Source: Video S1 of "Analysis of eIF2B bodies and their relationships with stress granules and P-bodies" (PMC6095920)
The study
The authors image fluorescently tagged proteins in living budding yeast (Saccharomyces cerevisiae) to study cytoplasmic assemblies of the translation initiation factor eIF2B. They use "eIF2B bodies" to mean foci or fibres containing eIF2B subunits, and examine them, alongside stress granules and P-bodies, under different glucose conditions and in strains with disease-linked eIF2B mutations.

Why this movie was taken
It follows eIF2B in starved cells when glucose is returned. The cells carry a GFP tag on the endogenous GCD2 gene, which encodes one of the five eIF2B subunits (green). They were grown to log phase, starved of glucose for 30 min, and placed under a 1% agarose pad. A 10% glucose solution in growth medium was then added to the pad and must diffuse through it to reach the cells (expected final concentration about 2%). Single-plane spinning disc confocal, 100x, one field, one channel, one frame every 15 s for 15 min. No printed clock or scale bar.

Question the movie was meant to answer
Does the distribution of GCD2-GFP in the cells change after glucose is added back, and if so how and when?

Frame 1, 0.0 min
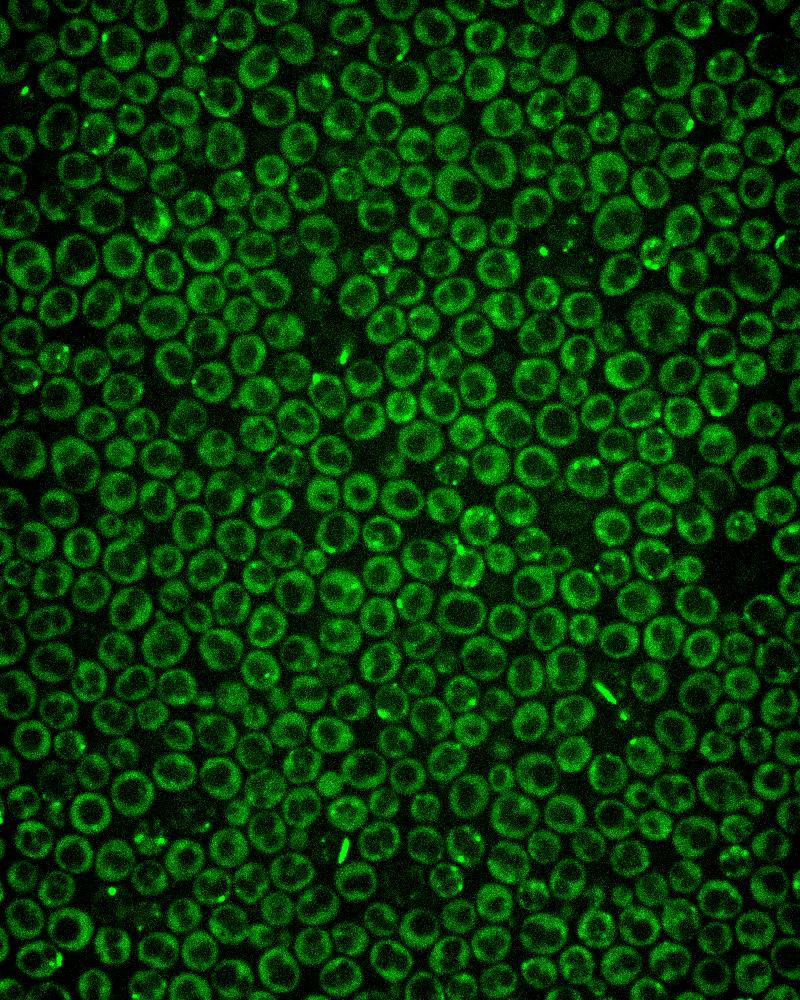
These budding yeast carry GFP on Gcd2, the delta subunit of eIF2B. eIF2B is a ten-protein complex, two copies each of five subunits, that swaps GDP for GTP on eIF2 so that eIF2 can deliver initiator tRNA to ribosomes. It normally works throughout the cytosol. In other studies, glucose loss shuts down yeast translation initiation within minutes, largely without eIF2α phosphorylation, and energy depletion that acidifies the cytosol can drive eIF2B into filaments. The experiment asks whether refeeding redistributes the Gcd2 pool as glucose diffuses through the agarose, so the exact time it reaches each cell is unknown.

After 30 min of starvation, most cells still keep Gcd2-GFP diffuse in the cytoplasm, which forms a rim around large organelles that exclude it. The biggest of these is probably the vacuole, and smaller ones may be nuclei. A minority of cells hold one or a few bright foci, often near the periphery, consistent with eIF2B bodies. A few intense short rods or fibres lie where the surrounding cell is faint or not resolved, so they may belong to out-of-focus or dying cells. Widespread assembly is therefore not evident at this starting point. A single plane will miss bodies above or below it, and some puncta could be autofluorescent.

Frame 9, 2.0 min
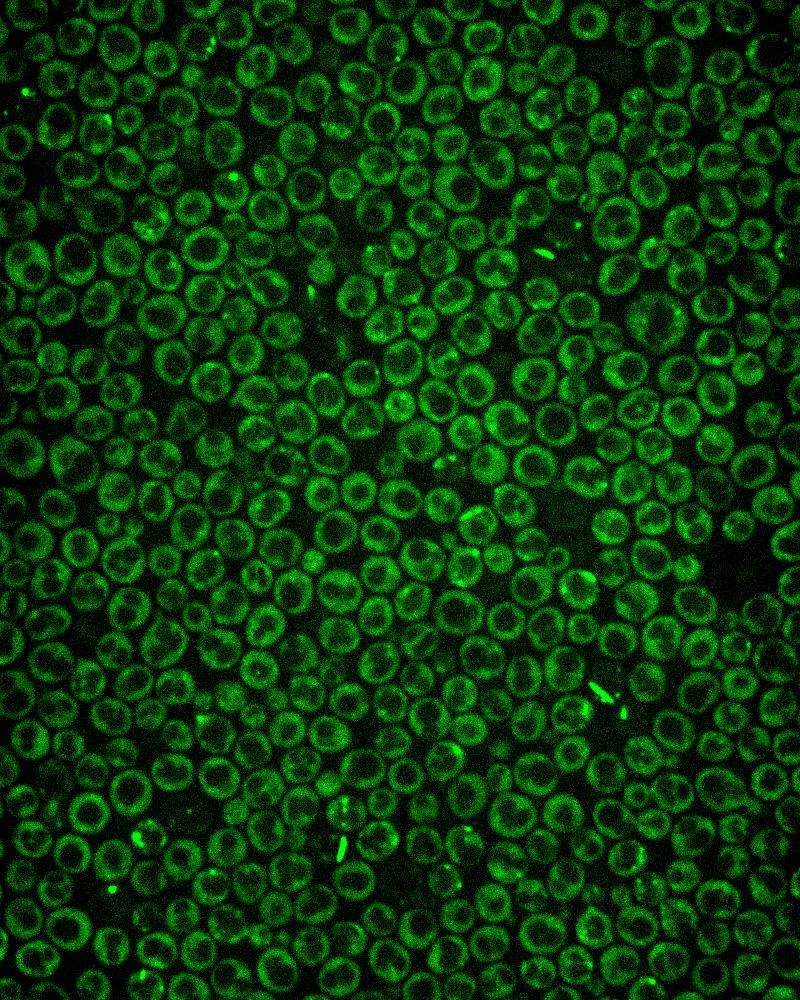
Most cells keep Gcd2-GFP diffuse around the vacuole, but the foci-bearing minority may already be starting to lose assemblies. Bright foci in the field fall by about a quarter, from roughly 100 to 70, and the share of cells holding one falls from about a fifth to a sixth. Diffuse brightness and sharpness barely change, so bleaching or defocus does not easily explain this. If real, the first cells may already sense glucose, though arrival is not seen and handling of the cells is another possible cause.

The small foci are mobile. In many cells they shift along the cytoplasmic rim or appear and vanish between frames, which fits small bodies diffusing through the thin optical plane. One faint cell near the centre shows several rearranging puncta, some brighter later, but merging cannot be separated from movement into focus.

The largest rods are steadier: two persist almost in place, while a compact spot becomes a short rod within about 15 s, probably by tilting into the plane. Their faint surroundings could mean that the fibres have taken up much of the local Gcd2, though sick or out-of-focus cells remain possible.

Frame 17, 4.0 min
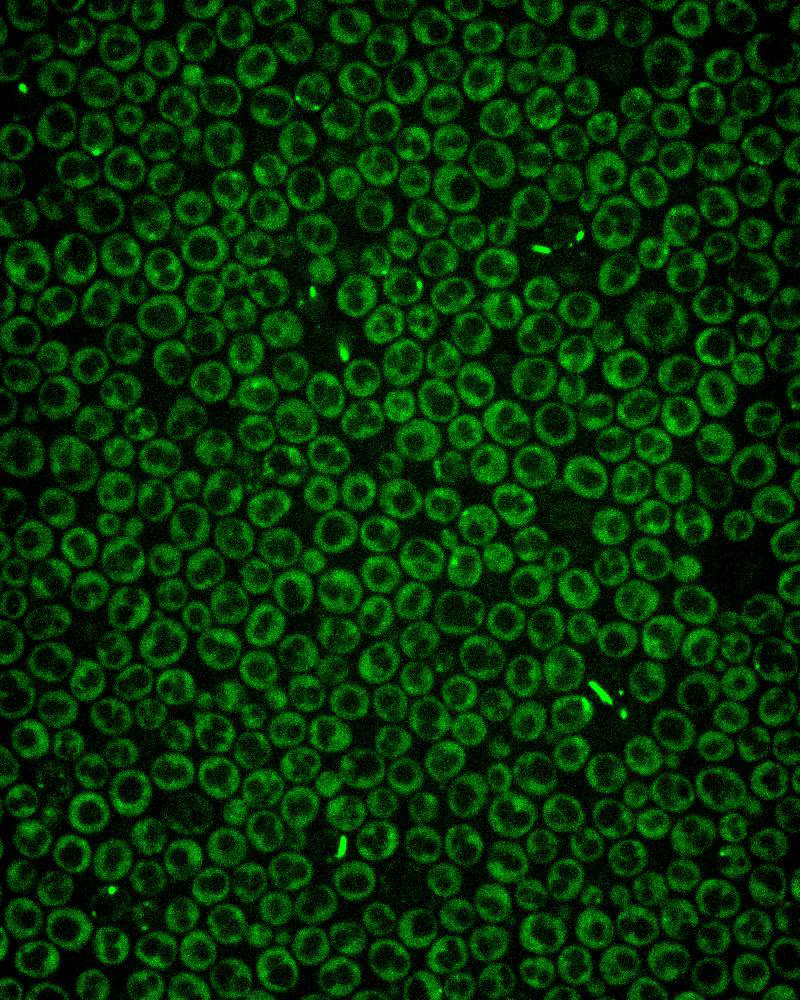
The cells are losing their small eIF2B foci, while the large rods persist. Bright foci in the field fall from about 70 to 45 between 2 and 4 min, and several cells with bright foci or arcs two minutes ago now hold mostly diffuse Gcd2-GFP. The faint central cell keeps conspicuous puncta past 3 min, then shows only weak ones by 4 min. This fits small assemblies releasing eIF2B as glucose restores energy and cytosolic pH, although single foci still come and go within 15 s.

Diffuse Gcd2-GFP also dims by about a tenth across the field between 3 and 4 min, too abruptly for steady bleaching and with cell edges still sharp. Glucose is known to acidify the yeast cytosol briefly before pH recovers [PMC7593968], and GFP dims in acid, so this dip might mark glucose entry. That is a guess; illumination or a small plane shift could also do it.

The rods behave differently. Two keep their length and place, and one in the upper faint area looks short, then elongated again, which supports tilting rather than disassembly. Another sharpens from a blur in a dark gap and stays, so it probably moved into focus. Their persistence could mean more stable packing, or cells too sick to respond.

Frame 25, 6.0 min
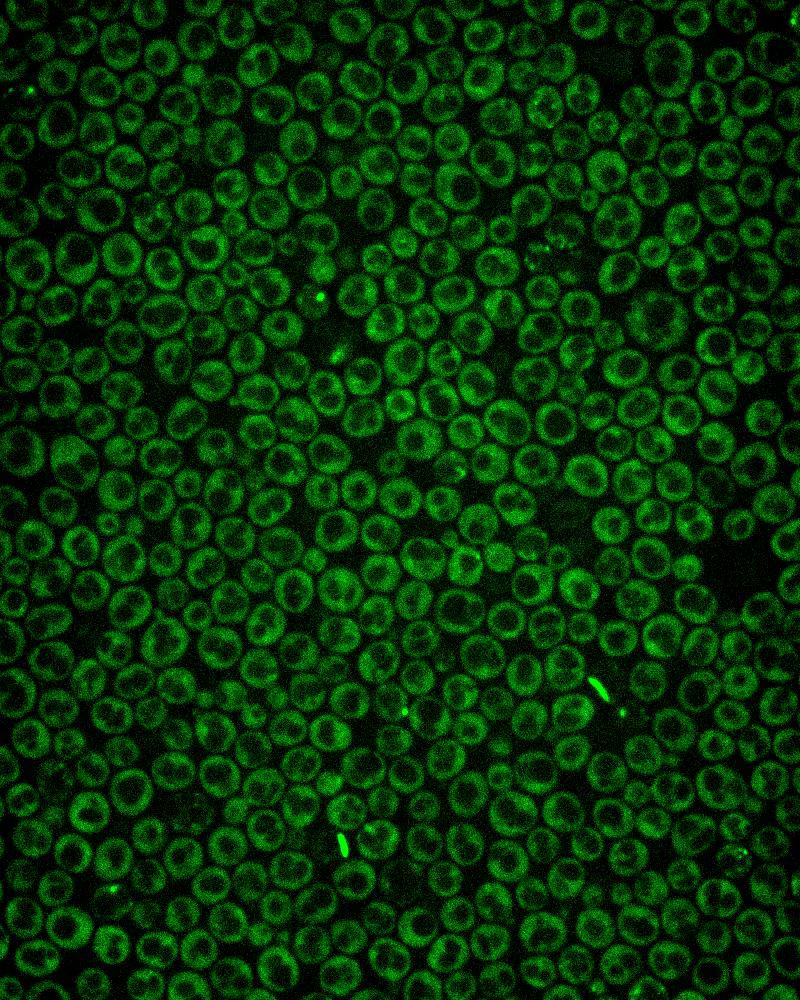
The starved cells keep losing bright eIF2B foci, now about 20 in the field against 45 at 4 min, cell by cell and not as one synchronous release. Most cells keep Gcd2-GFP diffuse, and several show clusters of weak puncta, which could be fragments of larger bodies or small bodies crossing the plane. The faint central cells regain puncta after looking nearly clear, so their earlier dimming was not a lasting loss.

The first larger bodies also go. The upper faint area is a group of neighbouring dim cells, each with its own assemblies. One cell's rod becomes a compact spot from 4.25 min and is replaced by dim puncta after 5 min. A second cell loses its bright body after 4.75 min, and from 5.0 min its cytoplasm becomes visible as a rim of diffuse Gcd2-GFP, as expected if subunits return to the cytosol. A third cell's body flickers between a blur and a short rod at 5.75 min, which fits tumbling through the plane.

Elsewhere two long rods keep their length and place, so any returning glucose has not dissolved them. Another rod, in a dark gap, dims only in the last frame, too recently to call dissolution.

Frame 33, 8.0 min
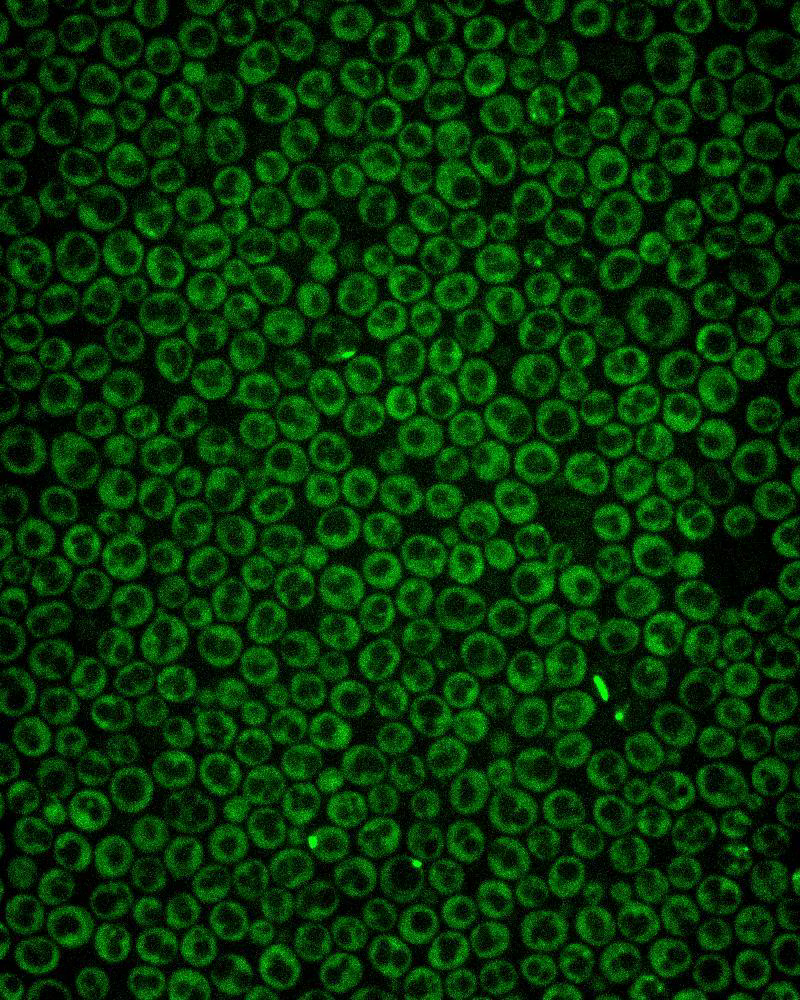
The cells with large assemblies are now refilling their cytosol with Gcd2 as one long rod breaks down. That rod holds its length until about 7.25 min, is roughly half as long at 7.5 min, and by 8.0 min is a compact wedge at the cell edge. Over the same time the dim cell holding it brightens from about 0.4 to 1.0 of the typical cytoplasmic level, while neighbouring cells barely change. Rotation probably contributes to the sudden shortening, but a cytosol gaining signal as its rod shrinks points to dissolution, with subunits released back into the cell.

The rod in the dark gap shows the same pairing. It becomes compact, moves along its cell's edge and is only a thin bar at 8.0 min, while the cell around it grows visible with diffuse Gcd2-GFP. These cells were therefore probably alive, with most of their Gcd2 locked in assemblies. A large, almost black cell nearby also begins to show a faint rim.

The other long rod keeps its length and its cell stays dim, so the response differs in timing between cells. Small bright foci change little, from about 20 to 16. Diffuse Gcd2-GFP across the field regains part of its earlier dip, which would fit cytosolic pH recovering but is not a pH measurement.

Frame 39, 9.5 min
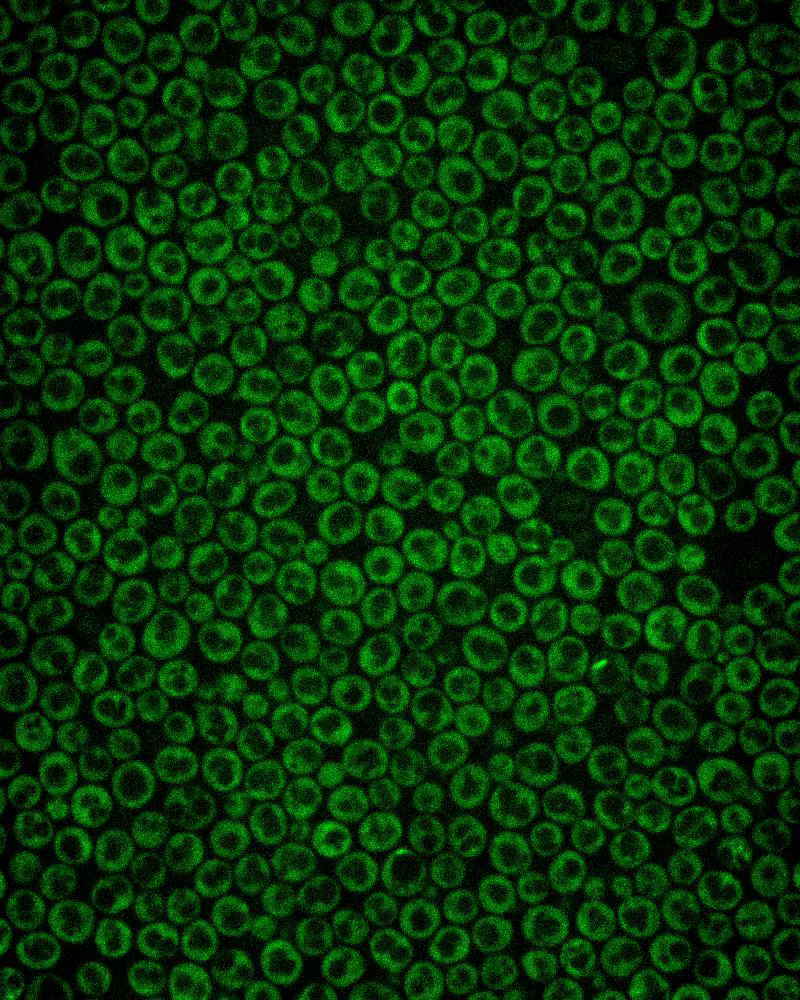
The cells are finishing the dissolution of their large eIF2B assemblies, as expected if glucose has reached them. The thin bar in the dark gap is gone by 8.25 min and the compact wedge left from the first long rod by 8.5 min; the latter cell's diffuse Gcd2-GFP then rises to about 1.5 times the typical level, leaving it brighter than its neighbours. A third body flattens along its cell's edge, then fades to a faint arc.

The last long rod keeps its length until 8.5 min, then shortens, swings round and thins to a small sliver by 9.5 min. The spot in the cell beside it flickers, shows last as a short arc at 9.25 min and is gone by 9.5 min. Both of these cells gain diffuse Gcd2-GFP, from about 0.4 to 0.6 of the typical level, while a neighbour without a rod does not. That favours return of subunits to the cytosol over simple loss from view, although rotation adds to the changes in shape.

Bright foci in the whole field fall from about 16 to 2. Restored energy and cytosolic pH could be loosening the filaments, but neither is measured here. The late rod shows that cells a short distance apart respond minutes apart.

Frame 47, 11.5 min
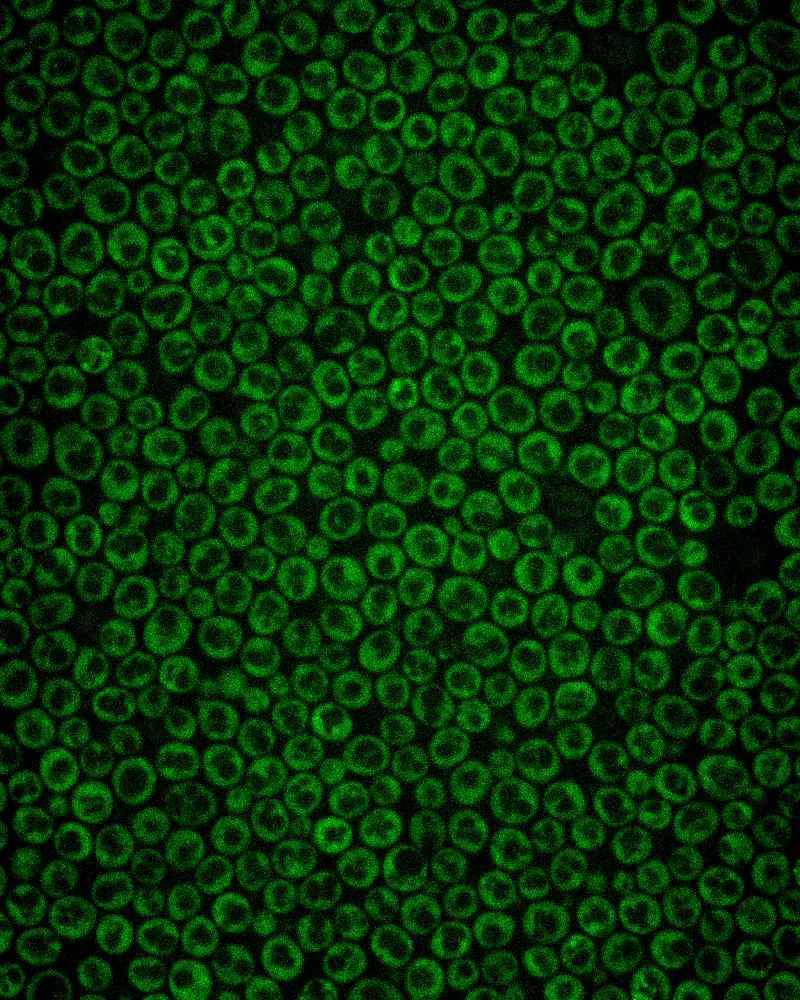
The cells have now lost the last large eIF2B assembly, leaving Gcd2-GFP almost entirely diffuse. The remaining sliver of the long rod shrinks through 10.5 min, is a small spot at 10.75 min and is gone by 11.0 min. As it goes, the cell holding it brightens further, to about 0.8 of the typical level at 11.5 min, so the rod's loss is better explained by dissolution than by tilting or focus drift. The faint peripheral arc in another cell is also gone, and that cell, nearly black at the start, keeps gaining a cytoplasmic rim.

Small foci clear slowly in a few cells. One cell with a conspicuous cluster of puncta changes to patchy and then mostly diffuse signal by 11.5 min. Another bright, granular cell with small puncta shows abruptly at 11.25 min, within one frame and as an adjacent cell dims, so a cell was probably displaced into the plane; new assembly is unlikely.

Dispersal probably returns eIF2B subunits to the cytosol, where they could recharge eIF2, but the movie does not measure exchange activity or translation.

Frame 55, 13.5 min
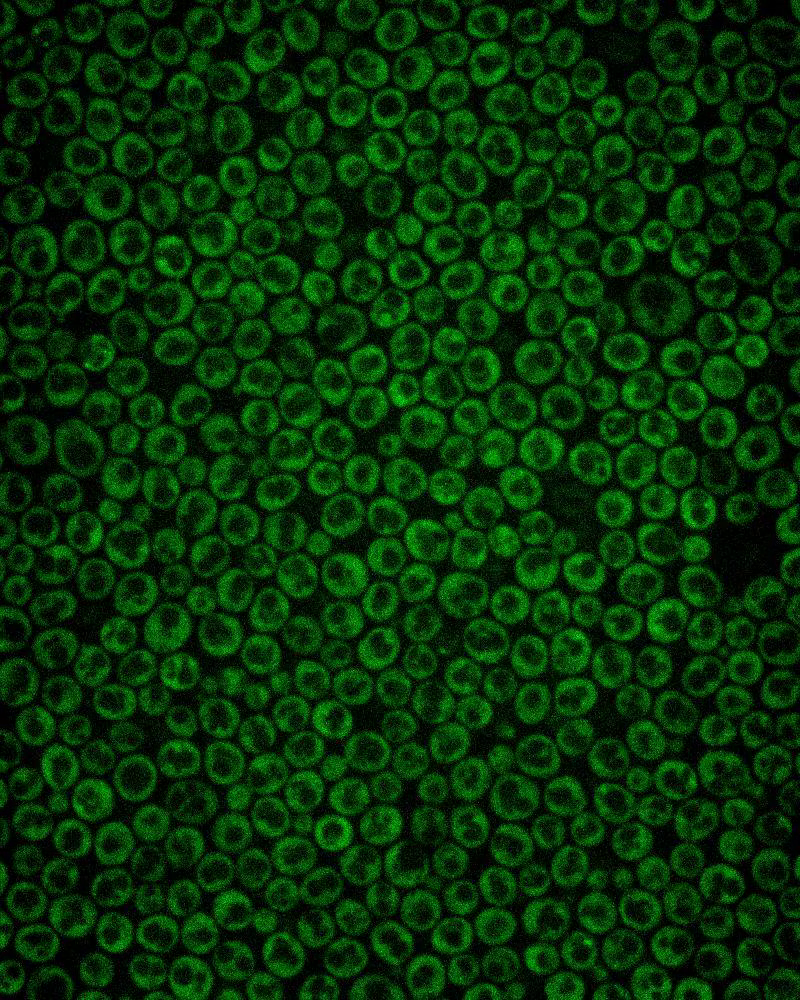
The cells have settled into a dispersed state: Gcd2-GFP stays diffuse in the cytoplasm around the vacuole and nucleus, and no rod or large body forms again between 11.5 and 13.5 min. The large assemblies have now been absent for about two and a half minutes while cell outlines remain sharp, and the cells that held rods keep a cytosol two to four times brighter, relative to the field, than before. Both favour dissolution over tumbling out of the plane. They also fit glucose having lastingly removed the starvation condition that held the filaments together, though cytosolic pH and energy are not measured.

A few weak puncta remain. The cell with the small cluster at 11.5 min still looks granular at 13.5 min, and isolated specks appear in other cells, mostly for only a frame or so. They could be small residual eIF2B bodies or autofluorescent granules, so clearance is not shown to be absolute. Because most cells were already diffuse at the start, the visible response belongs to the minority that had assemblies.

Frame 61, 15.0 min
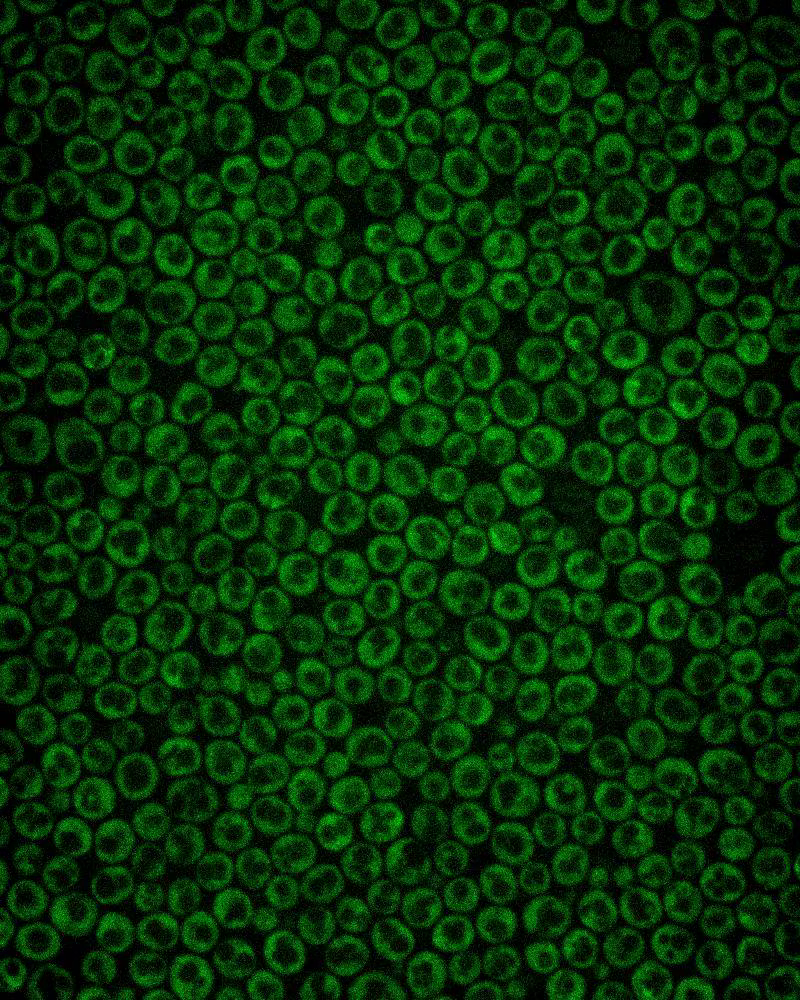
The cells remain in the dispersed state to the end of the movie, with no rod or large eIF2B body re-forming and Gcd2-GFP still diffuse around the vacuole. The large assemblies have now been absent for about four minutes. Over the whole movie, dispersal was staggered: bright small foci fell from the first minutes and were halved by about 4 min, the first larger bodies went near 5 min, and the long rods dissolved between about 7 and 11 min. The spread probably combines glucose diffusing through the agarose, differences in how fast cells restore energy and pH, and the longer time a large filament takes to come apart; the movie cannot separate these.

One granular cell still holds weak puncta at 15.0 min. It came into view only at 11.25 min, so its earlier history is unknown and its puncta could be residual eIF2B, autofluorescent granules or a sign of a compromised cell. Specks elsewhere last only a frame or so. Without a parallel starved field left unfed, glucose remains the likely cause of the dispersal, not a proven one.

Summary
EIF2B recharges eIF2 with GTP so that translation can start, and it normally works dispersed in the cytosol. In other studies, energy loss and cytosolic acidification drive it into filaments [PMC7358136]. After 30 min without glucose (0.0 min), most cells here still keep Gcd2-GFP diffuse around the vacuole. Roughly a quarter hold mobile foci, and a few very dim cells contain intense rods. Bright foci decline from the first minutes and are halved by about 4 min, while the rods persist. The first larger bodies go near 5 min. From about 7 to 11 min the long rods shorten and vanish one after another, and as each goes its dim cell fills with diffuse Gcd2-GFP. The last sliver is gone by 11.0 min. The dispersed state holds to 15.0 min and no large body re-forms. Returning glucose probably restores energy and pH, releasing the subunits. Neither was measured in this movie, but in the study's companion movie a cytosolic pH sensor brightens from about 4.5 min while Gcd1 foci disperse. Translation was not measured.

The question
Yes: Gcd2-GFP shifts from a mixture of diffuse protein, foci and rods to an almost entirely diffuse pattern. Bright foci fall from about 100 in the field at 0.0 min to 45 at 4.0, 20 at 6.0 and 2 at 9.5 min; the long rods dissolve between about 7 and 11 min; and dispersal persists at 11.5 and 15.0 min. The movie answers clearly that assemblies disappear, and that in rod-bearing cells the protein returns to the cytosol. It only partly answers when and why. Glucose arrival at the cells is unknown, one plane cannot track every body, and no unfed field is shown. Only a minority of cells had assemblies, so most show no redistribution. One granular cell, in view only from 11.25 min, keeps weak puncta to the end.

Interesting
First, rod-bearing cells look nearly empty of diffuse Gcd2 at 0.0 min, at about 0.2 to 0.5 of the typical level, yet reach roughly 0.6 to 1.5 of it once their rods have gone, while cells beside them change much less and an empty-looking cell without a rod stays dim. A rod therefore probably sequesters most of a cell's pool reversibly, and these cells were not dead. I am confident; z-stacks with a second cytosolic marker and total GFP per cell would test whether the amounts balance.

Second, small foci decline minutes before the long rods. Larger filaments may simply take longer to dissolve, or be packed differently, or their cells may recover energy later. I am fairly sure of the order, because the fall in foci runs through many cells, but not of the cause. Microfluidic refeeding with 3D tracking and a pH sensor could separate these.

Third, neighbouring cells given the same starvation differ greatly: most stay diffuse while a few form rods. Age, cell-cycle stage or energy state could set the threshold. The heterogeneity is clear, its cause a guess; lineage tracking with pH and ATP reporters before and during starvation would test it.

